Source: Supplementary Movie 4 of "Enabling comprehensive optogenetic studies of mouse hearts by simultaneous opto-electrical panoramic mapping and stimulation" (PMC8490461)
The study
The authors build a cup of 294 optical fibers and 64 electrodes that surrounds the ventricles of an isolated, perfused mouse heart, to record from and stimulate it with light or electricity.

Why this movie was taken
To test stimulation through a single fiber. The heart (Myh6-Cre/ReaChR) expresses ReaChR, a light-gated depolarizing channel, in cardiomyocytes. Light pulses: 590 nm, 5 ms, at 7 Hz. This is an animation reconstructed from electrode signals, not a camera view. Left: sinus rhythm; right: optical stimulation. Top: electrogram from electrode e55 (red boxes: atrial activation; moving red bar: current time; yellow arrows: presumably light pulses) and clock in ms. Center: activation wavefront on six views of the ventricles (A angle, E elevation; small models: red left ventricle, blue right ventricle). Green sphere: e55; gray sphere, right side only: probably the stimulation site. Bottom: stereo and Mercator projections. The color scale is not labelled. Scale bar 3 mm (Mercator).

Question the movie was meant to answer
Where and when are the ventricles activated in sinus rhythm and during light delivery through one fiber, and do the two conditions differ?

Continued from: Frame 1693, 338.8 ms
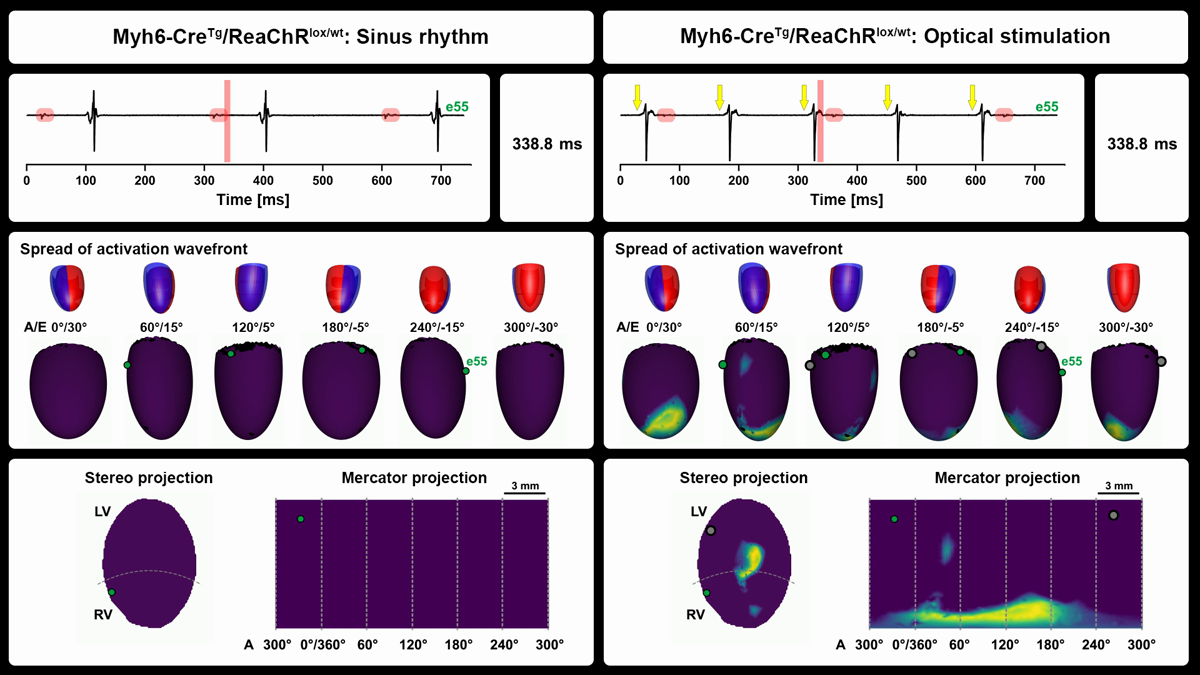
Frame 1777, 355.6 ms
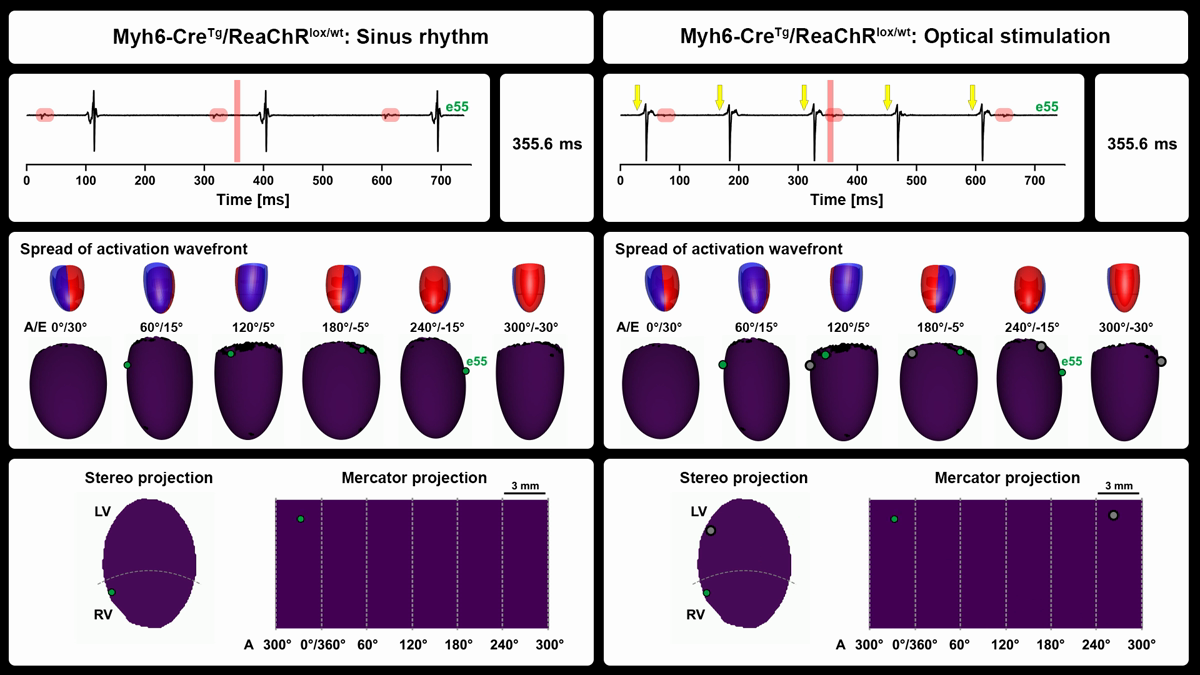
The third light-triggered beat has now finished, and the ventricles return to rest. The last myocytes to fire lie at the apex, mainly on the left ventricular side of the boundary: the strong patch there fades almost in place to a faint remnant at 341.6 ms and is gone by 344.4 ms. The right ventricular island has already disappeared. The fading in place fits converging waves meeting refractory neighbors, and no front follows. From the first faint signal at 316.4 ms, this beat took about 25–28 ms, so three pulses have produced almost the same activation time.

The paced atria are now entering their marked activation window, near 360 ms, after the second beat gave no response. On the printed trace this atrial signal follows its e55 complex by about 33 ms, against about 30 ms after the first beat, and comes about 287 ms after the earlier one. Fixed 2:1 backward conduction would keep that delay constant, so the drift leans toward an independent sinus rhythm slightly slower than two paced cycles. A change of 3 ms is small on this trace, and backward conduction that slows could look similar.

The sinus-rhythm ventricles remain quiet, about 35–40 ms after atrial activation, within the AV delay.

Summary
In sinus rhythm, the atria fire first, the AV node delays the impulse, and Purkinje fibers probably deliver it to many inner-wall sites. The atria fired near 30 ms. The ventricular surface then activated from 103.6 to about 117.6 ms: an apical patch first, a common first breakthrough in other mouse hearts (PMC7957598), a separate basal right ventricular site by 106.4 ms, then wide areas almost together. Two further sinus beats, about 290 ms apart, repeated this order almost exactly.

Light bypasses this route. ReaChR presumably depolarizes myocytes under one fiber at the left ventricular base, and gap junctions carry the wave onward. The light came on near 29 ms and the first tissue signal followed at 32–34 ms. Two limbs ran around the base at roughly 0.5–0.7 m/s and met on the right ventricular free wall by 51.8 ms. The right ventricular island and apex finished last, by 58.8 ms.

All five pulses were followed by such a beat, each over within about 24–28 ms. Fronts ended by collision, probably against refractory myocytes, and the ventricles stayed quiet between beats, without visible re-entry or extra beats. The fourth beat kept the same start and overall direction, but its lower right ventricle fired later.

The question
The two conditions differ clearly in origin, direction and duration. In sinus rhythm, the apical patch (103.6 ms) and basal right ventricular site (106.4 ms) came first, the left ventricular base followed (109.2–112.0 ms), and activation was almost finished at 117.6 ms. With light, the basal left ventricular fiber site led (about 35 ms), fronts met on the right ventricle (51.8 ms), and the apex was among the last regions. Paced activation took about 1.7 times as long (roughly 25 against 14 ms).

The movie answers the question clearly for these surface maps, but only partly for mechanism: it is one heart, three sinus beats and five paced beats, with reconstructed signals and no view inside the wall.

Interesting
1. Marked atrial signals followed the first, third and fifth paced beats, but not the second and fourth. They came about 287–289 ms apart, nearer the sinus interval (290 ms) than two paced cycles (284 ms), and their delay after e55 grew from about 30 to 37 ms. This favors an independent sinus rhythm over fixed 2:1 backward AV conduction, but backward conduction that slows is not excluded. Varying the pacing rate while recording atrial and His electrograms, then blocking the AV node, would separate these.

2. Some tissue fired too early for surface conduction. A basal left ventricular site 3.4 mm from the fiber fired about 2 ms after the fiber site in all five beats, before the tissue between them. The lower right ventricle lit over several millimeters ahead of the limbs in four beats, but about 4 ms later in the fourth. Backward-entered Purkinje fibers or deeper muscle could explain both, and scattered light the first; interpolation or a misread electrode could also contribute. Test with endocardial recording, chemical Purkinje ablation, dimmer light and denser optical mapping.

3. One left ventricular segment lagged in every paced beat, with a somewhat different shape in the fourth, and the apical edge moved more slowly than the basal limbs. This suggests anisotropy or locally weak coupling. The repetition is firm, but the cause is uncertain, since electrode sampling would repeat too. Rotate the electrode cup, pace from other fibers, then map fiber orientation and connexin-43.

